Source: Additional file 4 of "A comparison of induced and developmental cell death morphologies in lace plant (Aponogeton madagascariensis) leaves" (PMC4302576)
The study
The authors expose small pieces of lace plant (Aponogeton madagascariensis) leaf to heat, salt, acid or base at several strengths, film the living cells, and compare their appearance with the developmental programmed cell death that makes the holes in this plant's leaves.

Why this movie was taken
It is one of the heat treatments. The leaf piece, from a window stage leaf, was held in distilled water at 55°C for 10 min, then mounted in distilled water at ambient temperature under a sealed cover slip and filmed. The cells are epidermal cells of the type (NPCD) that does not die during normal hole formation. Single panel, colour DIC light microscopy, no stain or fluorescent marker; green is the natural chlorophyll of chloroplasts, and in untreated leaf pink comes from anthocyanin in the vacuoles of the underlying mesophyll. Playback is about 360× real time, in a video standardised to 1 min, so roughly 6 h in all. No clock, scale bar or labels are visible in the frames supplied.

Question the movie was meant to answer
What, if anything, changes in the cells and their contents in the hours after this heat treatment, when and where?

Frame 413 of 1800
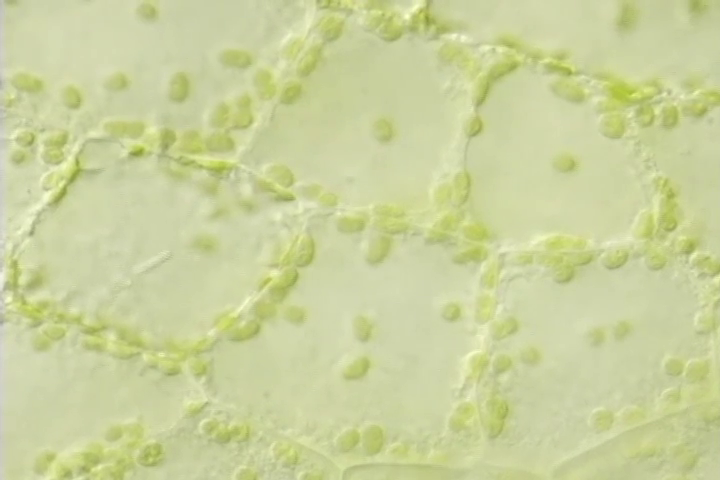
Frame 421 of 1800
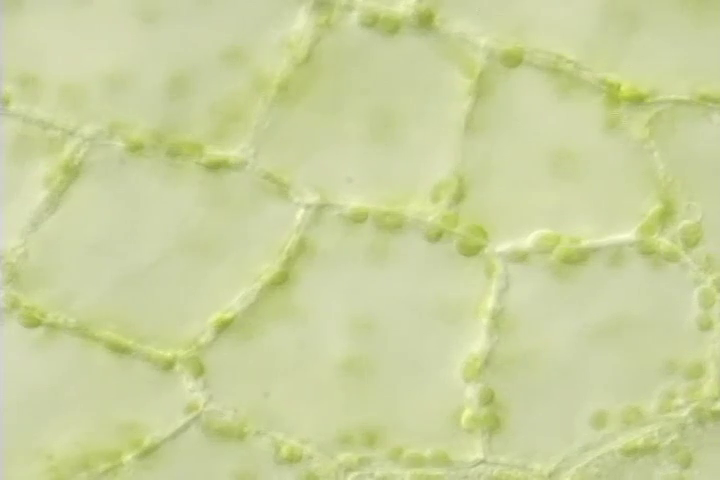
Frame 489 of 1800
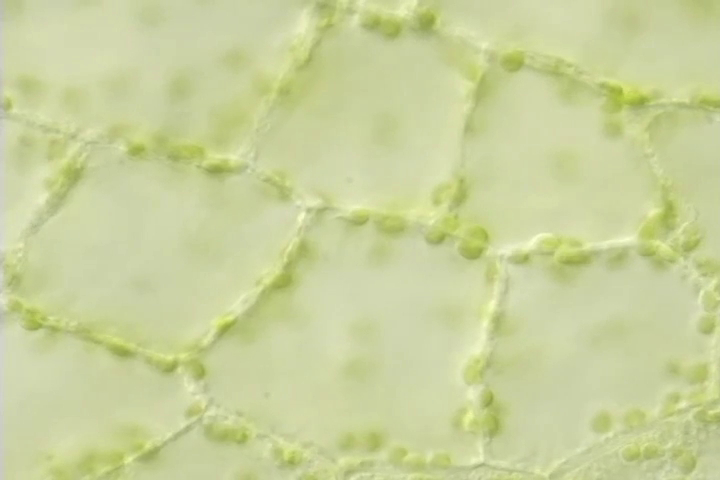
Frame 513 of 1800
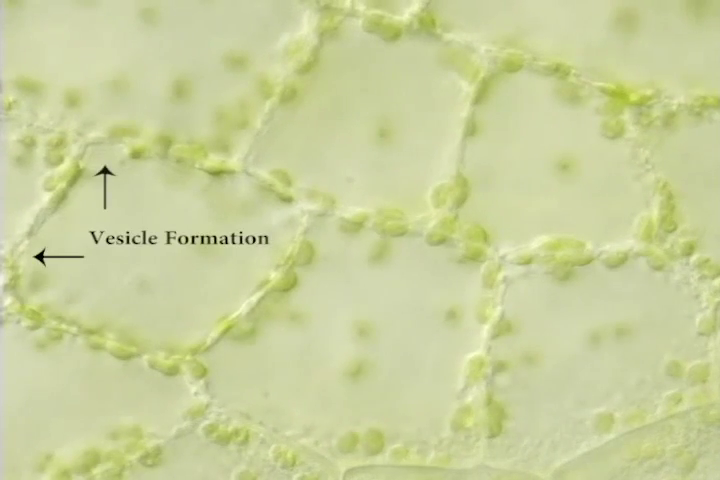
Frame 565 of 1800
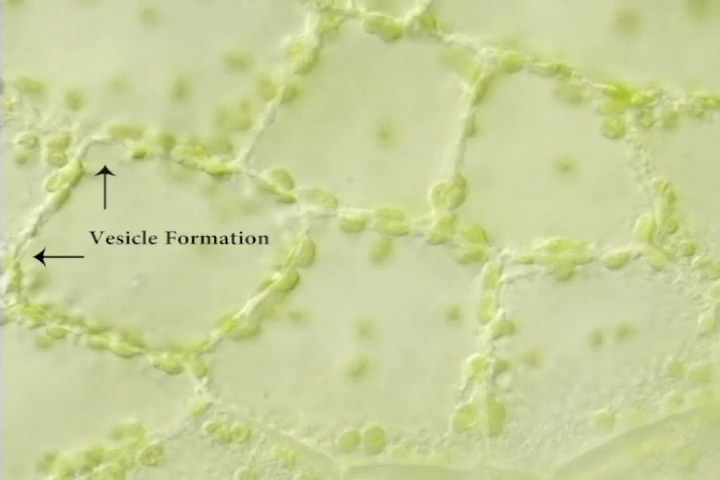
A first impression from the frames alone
A clear ring appears almost where a green chloroplast sat: chloroplast ghost or new vesicle?. Seen: in frames 206 to 411 a green, chloroplast-sized body sits against the lower right cell's left wall. It is blurred at 421 to 489 and small and green at 513. From about 565 to 616 a clear ring of about chloroplast size lies there, centred up to about half a body width lower. The ring stays sharp to about 1232 and fades as the protoplast leaves the wall; the next chloroplast up stays green. The earlier notes called the ring a bleb and did not link it to this chloroplast. Inference: one heat-damaged plastid may have swollen and lost pigment or burst its envelope, or a vesicle may have formed over or beside an intact chloroplast now out of focus. The authors labelled vesicles only in the left cell, whereas this one lies in the first cell seen to retract. Heat damage to thylakoids and envelopes is known, but one pale plastid among green neighbours would be unexpected.

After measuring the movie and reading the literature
Clear bubble sits beside an intact chloroplast
In one heat-damaged leaf cell a clear bubble-like ring becomes visible just below a green chloroplast, but that chloroplast stays green beside it, so it did not turn into the ring.

The question was whether one heat-damaged chloroplast lost its pigment and became a clear ring. The evidence, from one ring in one cell, says it did not. The tests that would prove what the ring is, a chlorophyll z-stack and membrane markers, cannot be run on this file.

In the lower right cell, against the left wall, a green chloroplast sits at about (504,362) in frame 403. The movie jumps to another focus at frame 415 and again at 493. Between those jumps the chloroplast blurs and could not be tracked. The rest of the field dims too: of 112 green bodies, 95 still pass the threshold at frame 454, then 111 at 562. After the second jump the chloroplast is back within 3 or 4 pixels, with a green peak of 36-37 units by frames 532-556 against 38.4 before. All four of the four green bodies beside this wall are found again at frames 562, 820 and 1129. One measure recovers more slowly: summed green is 6893 at frame 403, about 5100-5900 at 550-616, and 7211 at 925. Partial overlap or focus would explain this, but that is inference.

The clear ring is a second object, touching the chloroplast from below. Both are visible together from about frame 520 to 1231, and at the ring's centre the green excess is 2-7 units while the chloroplast beside it has 28-38. A pale spot lies at the same place in frames 208-403, with rising contrast, which suggests the body was already present at another depth. That part is not proven, because optical shading puts equally bright patches beside other chloroplasts.

The likely identity is a watery vesicle or vacuole-like bulge. Similar clear vesicles lie in the left cell, where the authors wrote 'Vesicle Formation', and in dying cells of one of four other movies, 3 mM HCl. Sampled frames of the control and 45°C movies show no comparable growing one, and the 400 mM NaCl movie is too crowded to judge. A pigment-free blister attached to the chloroplast is not excluded.

The source paper already says of this movie that vesicles increased while chloroplast number and shape did not appear to change. Figure 2C,D agrees, although this ring is not distinct there. Other lace plant papers describe vesicles in dying and non-dying cells. What remains new is only that this one unlabelled ring is separate from its neighbouring chloroplast. The event is ordinary, and a focus change made it look like a transformation.

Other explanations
1. Chloroplast ghost (P lost its pigment). For: similar size, adjacent place, lower integrated green at 511-616. Against: P is green beside the ring, and 4 of 4 green bodies persist. About 0.02. 2. A pigment-free blister still attached to P, with the thylakoids pushed aside. For: constant contact, and P looks narrower at 511-616. Against: P's area returns to 232-279 px at 820-925, and left-cell vesicles show no obvious plastid partner. Not excluded; about 0.05. 3. DIC shading or focus artefact only. For: other chloroplasts have bright lower edges, so it may explain the early pale spot. Against: a closed sharp circle persists for over 400 frames and moves with the retracting protoplast. About 0.01 for the late ring.

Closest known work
Nearest: PMC4302576 (source, opened): same movie, reports more vesicles with chloroplasts unchanged; what is left as new is only that this one unlabelled ring is a separate body beside a persisting chloroplast. PMC3466136 (opened, passages): vesicles in developmental death of the same plant, in 22% of NPCD, 38% of EPCD and 66% of LPCD cells; not heat. PMC6817616 (opened, passages): single-membrane and autophagosome-like vesicles in NPCD and dying lace plant cells after autophagy drugs; different trigger. PMC13222026 (not opened, search result only): swollen and degrading chloroplasts in an Arabidopsis maltose exporter mutant; would matter only if a plastid had been lost here.

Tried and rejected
Replacement of the chloroplast by the ring (rejected: both coexist). The pre-411 pale spot as proof of an earlier ring (downgraded: control spots overlap). Tracking P through 418-490 (failed: blurred). Precise ring diameter from line profiles (upper-left edge hidden by the chloroplast). Fixed-window greenness of the ring site (drifts; replaced by a ring-centred measure). Ghost plastids in four other movies (none noticed in sampled frames).

